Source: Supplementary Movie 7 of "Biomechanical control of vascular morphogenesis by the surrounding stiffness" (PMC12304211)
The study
The authors grow new vessel branches from human umbilical vein endothelial cells (ECs) in a microfluidic chip, where the cells sprout into a fibrin-collagen gel. They ask how branch elongation, the movement of ECs at the branch tip (tip ECs) and development of the lumen (the hollow inside the branch) relate to each other and to the physical surroundings.

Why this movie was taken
It shows a branch of ECs, without pericytes, in gel treated with transglutaminase, an enzyme that crosslinks fibrin and was used to stiffen the gel. The view is a single panel of differential interference contrast (DIC, label-free transmitted light) imaging with a 20x objective. Red marks the manually tracked nucleus of one tip EC and its accumulated path; it is not a fluorescent signal. The printed clock is hours:minutes, from 00:00 to 03:00, with images every 5 min. There is no scale bar in the frames shown.

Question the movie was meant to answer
How does the tracked tip EC move over time in the treated gel, and does the nearby lumen change in size?

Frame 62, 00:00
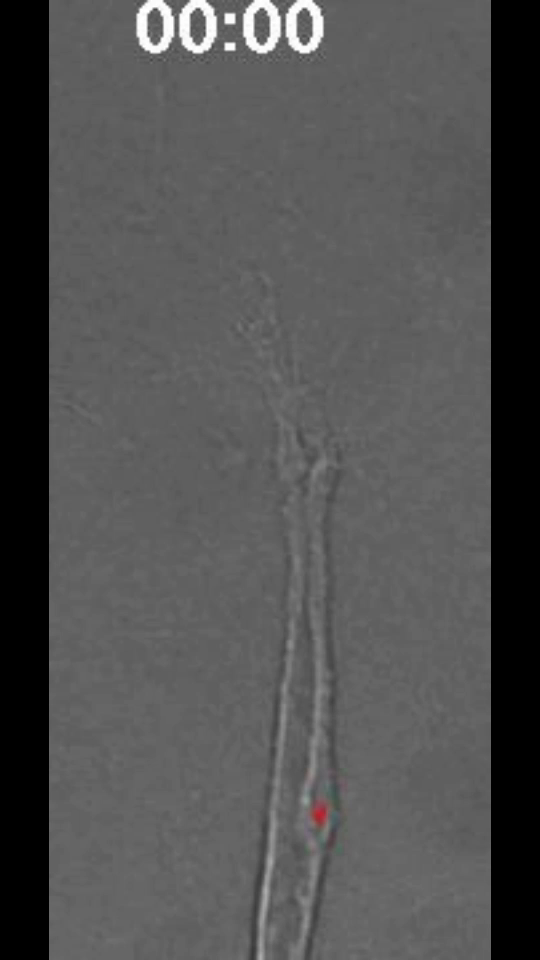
This endothelial branch is a hollow multicellular sprout growing into fibrin-collagen gel. In sprouting vessels generally, tip ECs extend actin-rich protrusions, grip matrix fibres through integrins, pull with actomyosin and clear a path with proteases. Follower ECs stay joined to them through VE-cadherin junctions and line the lumen, which fluid pressure from the parent vessel can help to open. ECs also move along the branch and exchange places, so a cell's advance and the branch's elongation need not match. Transglutaminase adds covalent crosslinks to fibrin, so the stiffened gel may resist both wall expansion and invasion at the front. With no pericytes present, any response comes from the ECs and the matrix.

At the start, the branch is already a slender tube: two refractile walls flank a space, probably lumen, that is wider at the base and tapers toward the front. Fine, branched protrusions reach from the front into the gel, so the tip is anchored or probing. The tracked EC's nucleus lies well behind them within one wall, which swells around it both outward and into the lumen. That leaves a long, thin stretch of branch ahead of the nucleus. A single frame cannot show whether the cell is migrating or the lumen is stable.

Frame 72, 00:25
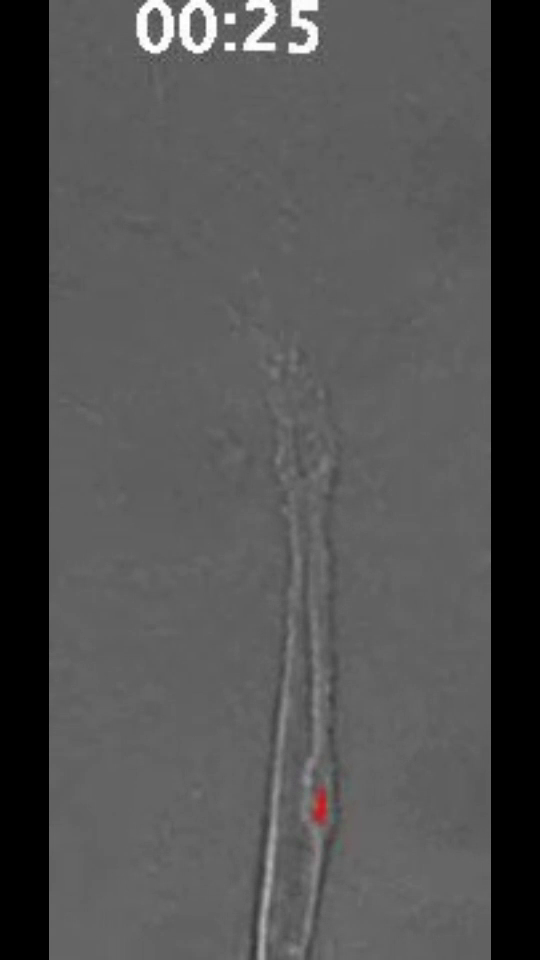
The tracked EC has begun to move its nucleus forward inside the branch wall while the branch itself does not lengthen. Its path hardly grows for the first 10 min, then extends tipward, mostly between 00:15 and 00:20. The wall's swelling shifts with it, its forward shoulder advancing and the wall behind thinning, so the cell's thick nuclear region is really moving. The total advance is still less than the length of that swelling. The branch front stays in place, which argues against the whole sprout being carried forward. Actomyosin and microtubule forces acting on the nucleus probably drive this, but DIC cannot show them.

At the front, the ECs remodel their protrusions: the long, slender extension shortens and a broader, lobed cluster forms, with no net gain into the gel. They are probably still probing the crosslinked matrix. The lumen beside the nucleus keeps about the same width, so this first step occurs without visible lumen expansion.

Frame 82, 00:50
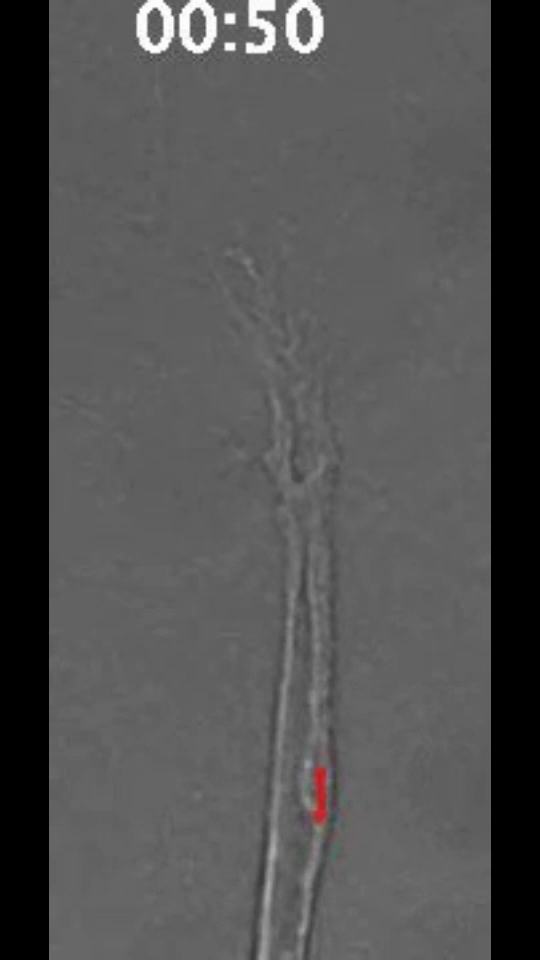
The tracked EC keeps moving tipward in steps while the lumen behind it narrows slightly. Its path lengthens modestly by 00:30 and clearly between 00:35 and 00:40, then stalls through 00:50. The wall's swelling travels with the nucleus, and its rear edge clears a stretch it had occupied. Such pauses may reflect repeated building and release of contractile force, though 5-min sampling could miss small movements.

Just behind the nucleus, the wall on the cell's own side draws gradually inward while the opposite wall stays put. It may be relaxing as the bulky cell body leaves, or ECs there may be contracting. Either way, the cell is advancing without visible lumen expansion.

At the front, ECs now push forked protrusions farther into the gel, from about 00:35, regaining reach. The junction where these arms meet the tube barely moves, so they are extending processes rather than lengthening the hollow branch.

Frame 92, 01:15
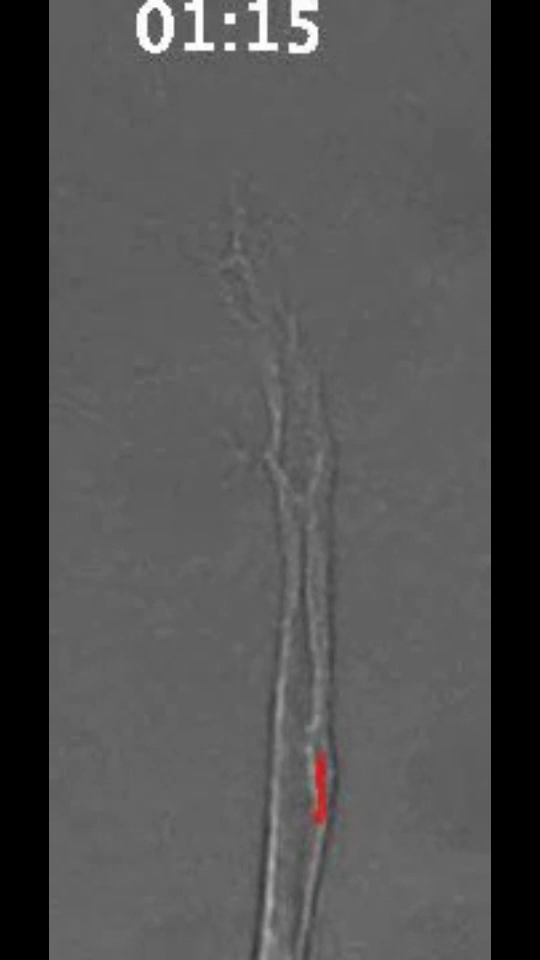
The tracked EC holds its nucleus almost still for 20 min, then takes one of its longer steps so far toward the tip. Its path stays the same length until 01:10 and extends by 01:15. During the pause the cell body reshapes: from about 01:00 its swelling flattens on the lumen side, becomes longer and slimmer, and its front shoulder creeps tipward, ending in a small hook in the wall by 01:15. The cell is probably stretching forward before pulling its nucleus after it, and the hook could be a border with the next EC, though DIC cannot identify junctions.

The branch changes calibre differently on either side of the nucleus. Behind it, the narrowing continues until about 01:00 and then holds, as both walls draw in and leave the tube about a tenth narrower than at the start. Ahead of it, the opposite wall bows outward, widening the branch there by about 7%. Fluid or cell bulk may be shifting forward, but DIC shows neither. Beside the nucleus, the small gain in lumen room comes mostly from the flatter cell.

At the front, ECs push a fine protrusion farther into the gel by 01:10–01:15. The fork behind it opens into a longer gap around 01:05, but its base does not advance, so this remains process extension and remodelling.

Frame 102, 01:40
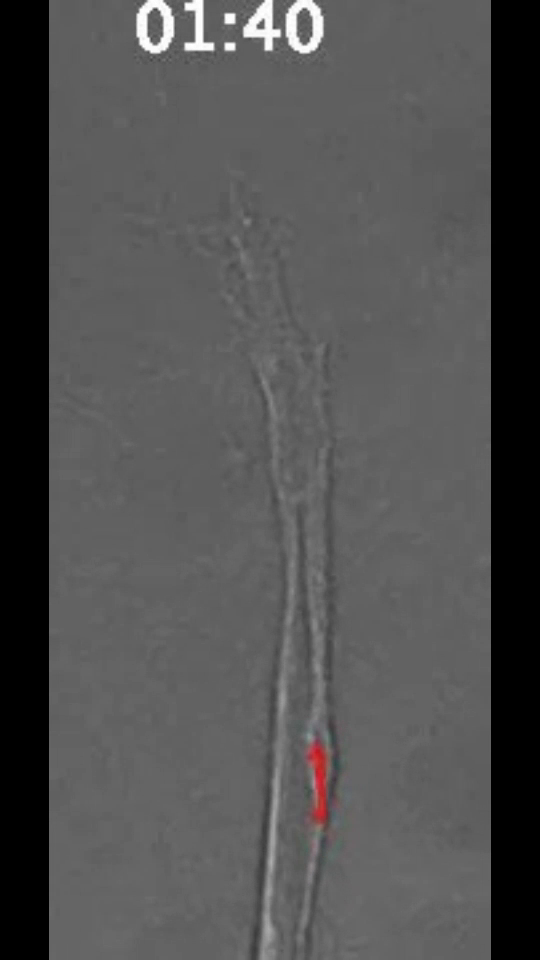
The tracked EC is barely advancing now: its nucleus takes a small tipward step by 01:20, shifts toward the lumen by 01:25, and edges forward again only around 01:35. Its front shoulder rounds up into the lumen and meets the wall ahead, while the small hook there disappears as a separate feature after 01:20. The hook was therefore probably a transient edge or fold of this cell or its neighbour rather than a stable border. The earlier stretching has not yet led to a large pull forward of the nucleus.

The opposite wall stays put, so any slight loss of lumen room beside the nucleus comes from the cell's bulge; the lumen as a whole does not visibly expand.

At the front, ECs spread their protrusions instead of reaching farther. The arm on the tracked cell's side lengthens and the fork opens into a rounded gap by 01:25–01:30, then becomes less distinct. Its base stays fixed, so adhesion and actin are probably being reorganised without elongation of the hollow tube.

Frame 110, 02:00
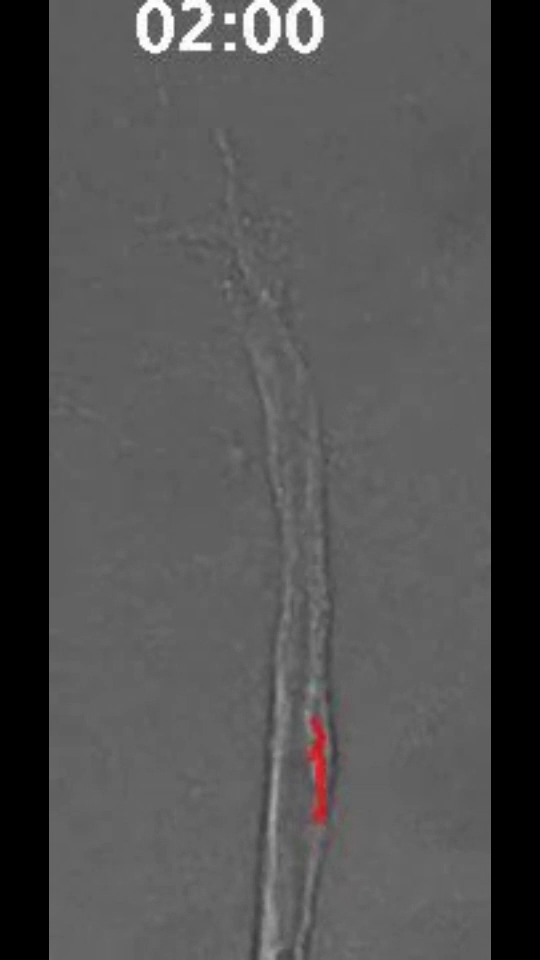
The tracked EC resumes its advance while the narrow branch ahead of it begins to open. Its nucleus moves little until 01:45, then takes three similar steps tipward by 02:00, shifting away from the lumen at 01:50 and back toward it afterward. The cell's swollen front shoulder advances too, so the delayed pull forward after its earlier stretching has probably begun.

Ahead of the nucleus, the opposite wall bows farther outward, and the space between the walls there widens by roughly a quarter. The pinch at the fork's base, fixed until now, gives way from about 01:50. By 02:00 two separate walls run from tube to front. This is probably local lumen opening, from fluid pressure or EC rearrangement, although DIC cannot prove the spaces connect. Beside and behind the nucleus, width changes little.

At the front, ECs lose the arm on the tracked cell's side by 02:00, and that wall now curves into the main protrusion, which has lengthened since 01:45. The fork's arms thus appear to be converted into branch walls: the two-walled body now reaches more than two branch widths past the old fork base. The branch itself is elongating, probably as ECs consolidate competing protrusions into one leading process.

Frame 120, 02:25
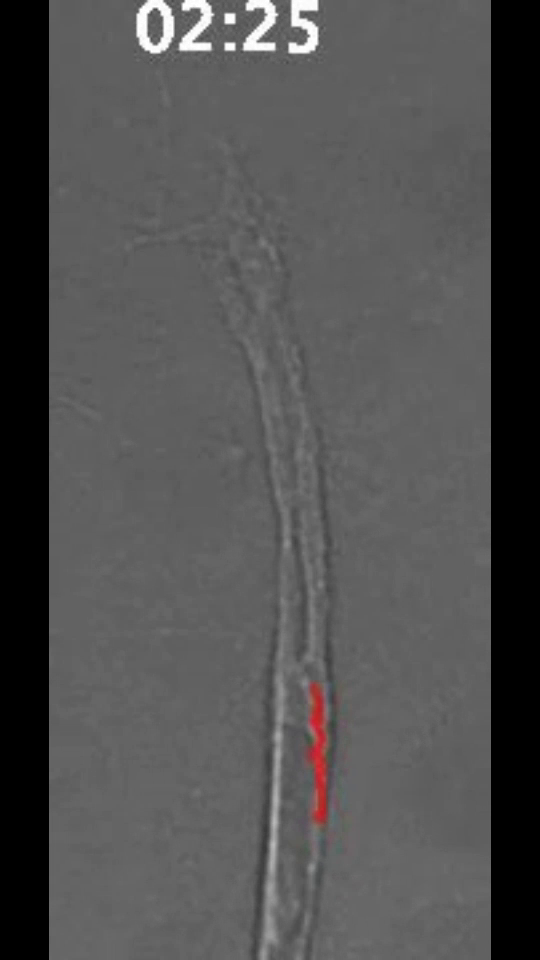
The tracked EC advances throughout, ending with its largest single step so far. Its nucleus moves tipward at 02:05 and 02:10, slows at 02:15, gains again by 02:20, and by 02:25 jumps forward by about a quarter of a branch width. Its front bulges into the lumen, where a fine strand or fold reaches toward the opposite wall from about 02:15 and becomes a more obvious fold by 02:25. This could be a thin protrusion or part of a neighbouring EC; either could make local room for fluid scarce without closing the tube.

Behind the nucleus, the wall on the cell's side shifts slightly outward, while the opposite wall holds, so there is no broad expansion. Near the base, an edge crosses the lumen by 02:20, perhaps a fold or another EC. Farther ahead, the interior narrows again near the old fork base by 02:15, so the space does not stay openly continuous to the front. Between the nucleus and that pinch, however, the branch keeps the room it gained, with its opposite wall edging farther out.

At the front, ECs broaden their base forward and lengthen a side process while the leading process fades, so several processes still compete there.

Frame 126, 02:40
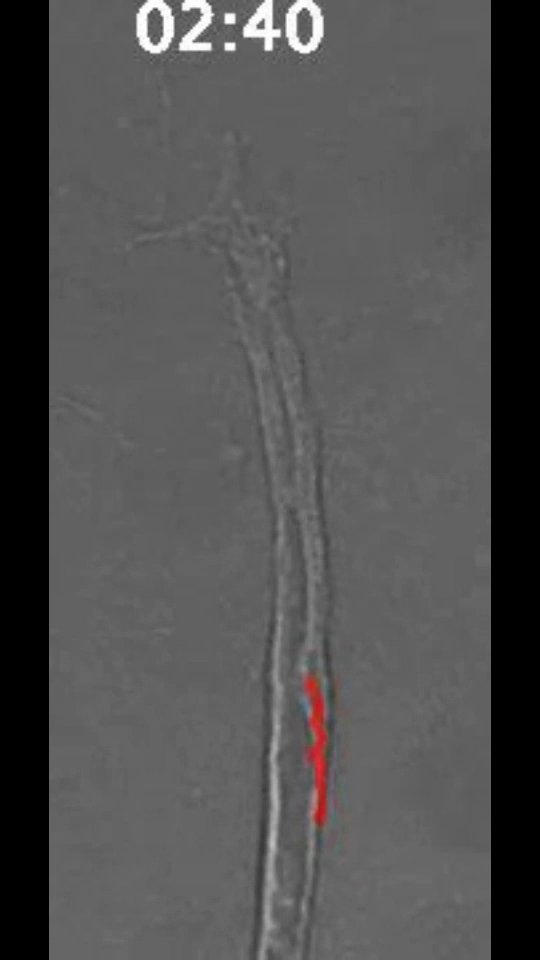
The tracked EC has slowed again: its nucleus shifts toward the lumen by 02:30, takes a small tipward step by 02:35, then hardly moves. Ahead of the nucleus, the fold that reached across the lumen shrinks to a small knob by 02:30, and by 02:35 the cell's front shoulder lies along its own wall. The fold was therefore a temporary protrusion or edge, perhaps withdrawn by actomyosin, and not a lasting partition.

With that fold gone, the lumen beside and just ahead of the nucleus looks clearer. The opposite wall there shifts outward only slightly and becomes wavy by 02:40. Farther ahead it bows out more, and the tapered space just short of the pinch widens. This is local opening in front of the cell, while the tube behind the nucleus narrows slightly.

At the front, ECs draw the broad, ragged base they had pushed forward into a smooth neck whose two edges continue the branch walls. The two-walled body now ends well over a branch width farther into the gel than before this consolidation. A thin, curved leading process remains and the side process persists. The finest reach stays about the same, so ECs appear to be filling in a branch body behind protrusions that were already there.

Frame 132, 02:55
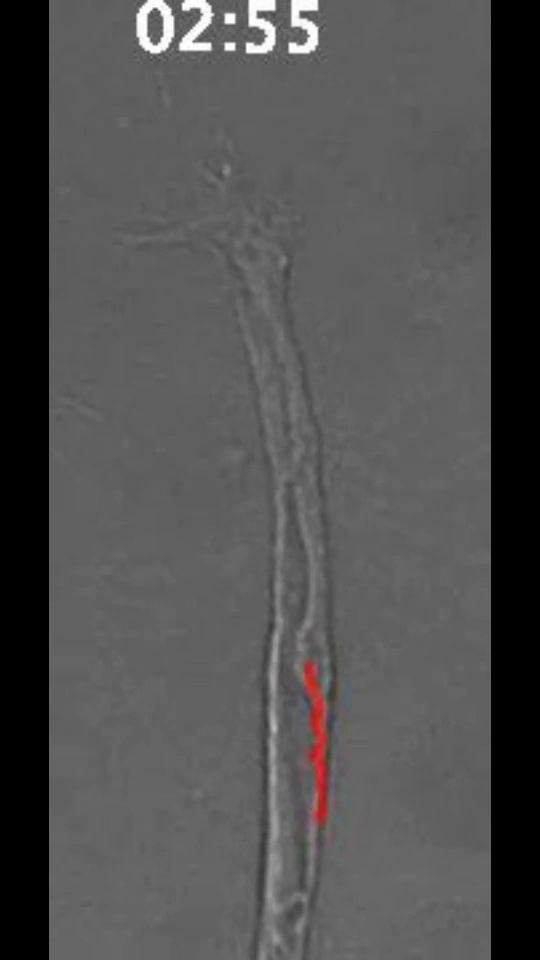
The tracked EC resumes its advance after holding through 02:45, taking two nuclear steps tipward by 02:55, the second about twice its average. Its front shoulder also advances and rounds into the lumen, so the cell body probably extends first and the nucleus is drawn after it, as seen earlier.

Beside the nucleus, the opposite wall loses its waviness and sits very slightly farther outward, but the shoulder's bulge takes up much of that room. Between the cell and the pinch, the space widens a little more and its tapered end creeps tipward. Local fluid pressure or EC rearrangement could do this; the tube behind the nucleus does not share in it, so it is not broad expansion.

Near the base, the edge that had crossed the lumen faintly sharpens and spans it from 02:45, perhaps a fold or another EC moving up.

At the front, ECs shorten the leading process into a refractile knob with fine spikes by 02:50, while the side process persists. The two-walled body holds its new position, so the branch does not clearly elongate during this interval.

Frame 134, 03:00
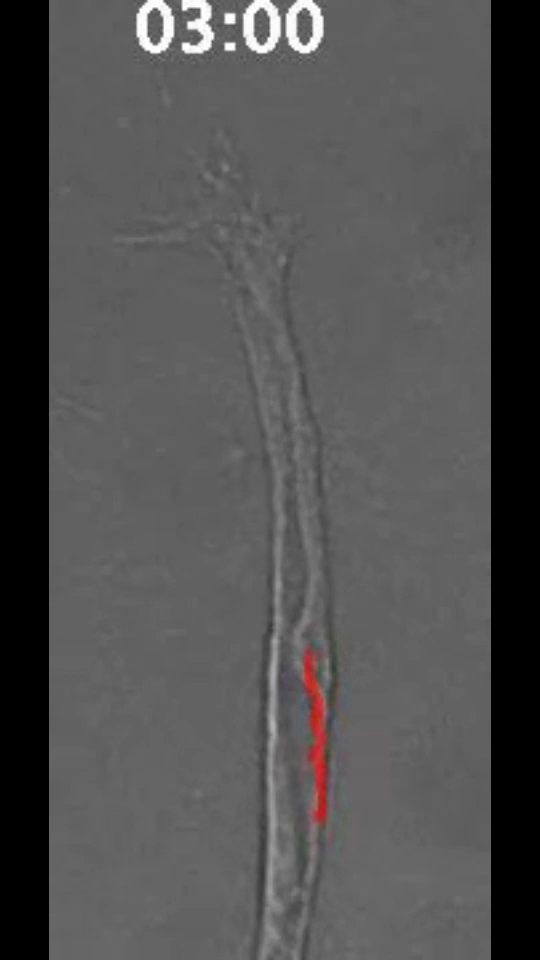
The tracked EC ends with a larger step, as its nucleus moves tipward by more than twice its average 5-min advance. Its front shoulder barely advances and changes from a rounded corner to a smoother slope, so the nucleus is closing up on a cell front that had already extended. This supports stretching first and nuclear pulling afterward, probably by actomyosin.

Beside the nucleus, the opposite wall holds and the lumen does not visibly widen. Near the base, the edge across the lumen becomes less distinct, favouring a changing fold over a fixed partition.

At the front, ECs spread the compact knob into a spiky cluster, while the side process persists.

Over 3 h, the nucleus advances roughly two and a half branch widths in steps, while the two-walled branch body gains about four. The tube behind the nucleus ends about an eighth narrower than it began. Ahead, in the once-tapered stretch, the space between the walls roughly doubles. EC advance here accompanies branch elongation and needs no broad lumen expansion, though without an untreated branch the movie cannot credit gel stiffening.

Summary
The branch is a hollow endothelial sprout whose ECs probe the matrix at its front, while the tracked cell migrates within the wall well behind. Its nucleus advances tipward by about two and a half branch widths in three hours. Steps are separated by pauses, including a near-hold from about 00:40 to 01:10, and almost half of the advance comes after 02:00, with the largest single step between 02:20 and 02:25. The cell's front shoulder sometimes extends before the nucleus follows, probably through actomyosin pulling.

The branch also elongates. Its two-walled body ends at a fork that hardly moves until about 01:45. By 02:00 the fork's arms have become branch walls, and between about 02:20 and 02:40 a ragged front is drawn into a further stretch of two-walled body. The total gain is about four branch widths. The finest protrusions gain reach mainly before 02:00, then stall. So ECs probably extend processes first and then fill in a branch body behind them. DIC cannot show whether this new part is hollow throughout.

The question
The movie answers this partly. The tracked EC moves persistently toward the tip without sustained reversal. Lumen size depends on where it is measured. Beside the moving nucleus the space stays similar or slightly smaller as the cell bulges inward. Behind it, near the base, the tube narrows by about a tenth between 00:35 and 01:00 as both walls draw in, then fluctuates and ends about an eighth narrower than at the start. Ahead of it, in the once-tapered stretch, the space between the walls roughly doubles, mostly after 01:50, because the opposite wall moves outward. There is no broad expansion: the nearby lumen behind the cell shrinks slightly while the narrow part ahead opens. One branch, without scale bar or untreated control, cannot establish an effect of stiffening.

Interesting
1. The opposite wall bows outward in the stretch the cell is entering, while the tube behind narrows. Fluid pressure could push it, or the arriving cell's bulk could make room. Pressure alone would be expected to widen the tube behind as well, unless its walls are stiffer or contracting. In similar on-chip branches, added intraluminal pressure expanded the vessels and suppressed elongation [PMC9098626], whereas here local opening accompanies elongation. I am fairly sure of the shift, unsure of its cause. Changing luminal pressure while imaging a lumen tracer and fluorescent membranes would test this.

2. The nucleus stays far behind the front, and the two-walled body gains more ground than the nucleus does. Other ECs may supply the new front, or the tracked cell may be very long. ECs in aortic-explant sprouts do overtake one another, even at the tip [PMC6594931]. I am confident of the separation, not of cell ownership. Mosaic membrane labelling with VE-cadherin imaging would show which cell owns which process.

3. A side process persists and lengthens from 02:00 to 03:00 while the leading process is remodelled. It might steer the branch or begin a new one. I am moderately sure it persists; its role is speculative. Longer imaging with labelled actin and matrix fibres, plus laser ablation of the process, would test it.

